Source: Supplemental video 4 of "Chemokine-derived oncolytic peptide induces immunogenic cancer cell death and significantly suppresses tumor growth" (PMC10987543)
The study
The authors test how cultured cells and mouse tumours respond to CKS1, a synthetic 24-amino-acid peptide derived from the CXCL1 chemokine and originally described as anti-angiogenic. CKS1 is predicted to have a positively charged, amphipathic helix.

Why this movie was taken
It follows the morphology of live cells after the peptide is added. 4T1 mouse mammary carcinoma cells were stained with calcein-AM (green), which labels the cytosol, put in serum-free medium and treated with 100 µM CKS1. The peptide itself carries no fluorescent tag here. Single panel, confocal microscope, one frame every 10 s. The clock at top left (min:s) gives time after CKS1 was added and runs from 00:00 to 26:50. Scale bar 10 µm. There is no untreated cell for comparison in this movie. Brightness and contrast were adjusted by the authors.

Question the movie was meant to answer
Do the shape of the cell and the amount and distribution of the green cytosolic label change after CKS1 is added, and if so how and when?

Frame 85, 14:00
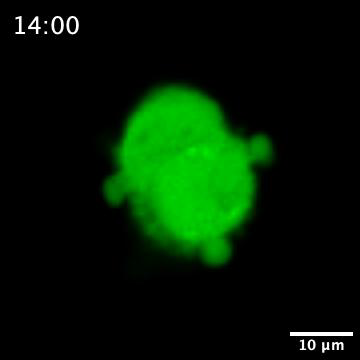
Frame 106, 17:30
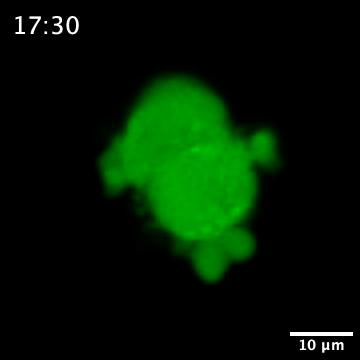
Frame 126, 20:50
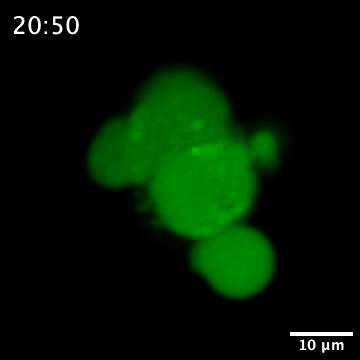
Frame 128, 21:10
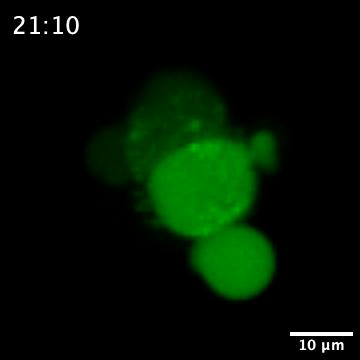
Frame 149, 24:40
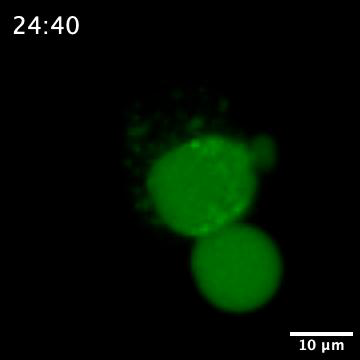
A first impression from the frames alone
A smaller, newer bleb outgrows and absorbs the larger, older one. Seen: at 16:50 the new bleb is only a small lobe beside the older bleb. By 18:20 it is larger and round, while the older one is tapered and shrinks, and by 20:50 the older one is only a shoulder. Established: with equal tension and fluid membrane, the smaller bleb needs the higher pressure and should drain into the larger. Inference: the initial reversal suggests unequal envelopes. The older bleb may have rebuilt some cortex and stiffened, so partial cortical repair may still work after 16 minutes, and pressure finds fresh, bare membrane instead. This qualifies the reading that cortical repair has simply failed.

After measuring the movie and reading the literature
A new cell bubble outgrows its older neighbour
In one cancer cell dying from a membrane-damaging peptide, an early membrane bubble stalls, a new one swells beside it, and the old one shrinks to a shoulder and merges into its outline; one focal plane cannot show why.

The deciding tests, actin or membrane imaging and a 3D stack, do not exist for this cell, so only the shape change can be confirmed, in one event in one movie.

A bleb emerges at the lower edge at about 13:40, swells for a minute and then barely grows, at 18-20 µm². At about 16:30 a bulge opens on its flank near the neck. Its fitted radius climbs from about 1.1 to 3.8 µm by 18:20 and 5.4 µm by 20:40. The older lobe becomes a cone, slides sideways, falls from 16 to 10 µm² between 18:10 and 19:00, and is a shoulder by 20:50 that smooths away by about 22:00-23:10.

'Absorbs' describes the outline. Treated as a sphere, the old lobe could supply only some 10-15% of the new lobe's volume at 20:40, though possibly a large share early on. The remainder must come from the body or water entry; flow was not measured.

The paradox of a smaller bubble beating a bigger one is short. It lasts about 30 s by tightest curvature and about 70 s by longest-arc fits. For most of that time the new lobe is about half as bright as the body while the old one is well in focus, so its widest section may lie outside the plane. The first reader named that as a refutation; it is neither shown nor excluded.

Evidence on unequal walls is mixed. The old lobe has straight flanks, unlike a spherical cap, and the right bleb also slows. But the left bleb, the oldest, keeps expanding into a smooth dome: two of three early sites slow, one does not. Regrown cortex, remaining attachment and limited membrane would all fit the slowing.

On anatomy, the upper region loses dye at 21:00-21:30, whereas the lower round body and bleb keep matched brightness until 26:10 and empty together. This suggests two cells. The old remnant's signal survives the first burst, so both lobes probably belong to the lower one, although its measuring window lies close to the new lobe.

No clear repeat was found in three other movies viewed. The best candidate, in movie 5, is a neighbour's bleb lost on lysis; lobes in movie 1 cannot be ordered by age.

The paper reports swelling, blebbing and bursting, and Fig. 3C shows the stages without comment. A published model already allows a new bleb before the old one fully retracts. This is one example of familiar bleb mechanics: a sound observation, an undecided mechanism and modest interest.

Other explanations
1. Out-of-plane geometry (about 35%): the new lobe entered the section from above or below and was already the larger, so equal-tension pressure balance explains it. For: low brightness at first, and the old lobe dims later. Not excluded; this is the first reader's own refuting condition. Against: smooth growth from about 1 µm, and small objects also look dim through blur.
2. Equal tension after onset (compatible with the others): from frames 103-107 the old lobe is as sharply curved or more so, so its decline needs no special wall; only the birth of the side lobe does, as for any bleb.
3. Old tip adhering to the collagen-coated glass or tethered (about 15%). For: cone shape, tip staying near y = 275-280. Against: it moves 3 µm sideways.
4. Lobes from different cells (about 5%). The object may be a doublet: the upper region empties at 21:00-21:30, while the lower round body and lower bleb hold a brightness ratio of 0.99-1.02 until 26:10 and then empty together. The old remnant's signal does not fall at the first burst (63 -> 65), which puts it in the lower compartment; but that fixed window is close to the growing new lobe, so this check is weak.
5. Splice, bleaching or display artefact: rejected (contours normalised to body brightness).

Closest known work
PMC4632591 (opened, passages) is nearest: a mechanical model of bleb retraction by a reformed cortex, which states that a new bleb could occur before the last one has fully retracted. Same: an ageing bleb giving way to a new one. Differs: single axisymmetric bleb, constant volume, no touching blebs, no lytic peptide. Left as new: one example of a side-by-side takeover with outline merging during swelling.
PMC7817837 (opened, passages; abstract): calcium and ERM control of cortex reassembly; the searched terms found nothing on paired blebs.
PMC6391022 (opening only): bleb inflation by redistribution at constant cell volume.
PMC8293990 (opening only): osmotic swelling and blebbing in pyroptotic astrocytes.
PMC5709380 (opening only): pressure and weakened-cortex size in bleb growth.
PMC2064524 (Charras 2006, cortex reassembly in blebs) could not be opened.

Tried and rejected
The notch-based area split works only for frames 110-115, so curvature fits served the start and outlines the end. The first comparison of the old lobe's tightest curvature with the new lobe's fitted radius was not like with like; it understated the reversal and is replaced above. The angular outline kymograph failed on the empty last frame. The movie 5 pair is a neighbour's lysis. Movie 1 lobes cannot be ordered by age. A total-dye budget was not used, as bleaching, defocus and display scaling are uncorrected. A general rule that early blebs stall was dropped: the left bleb contradicts it.

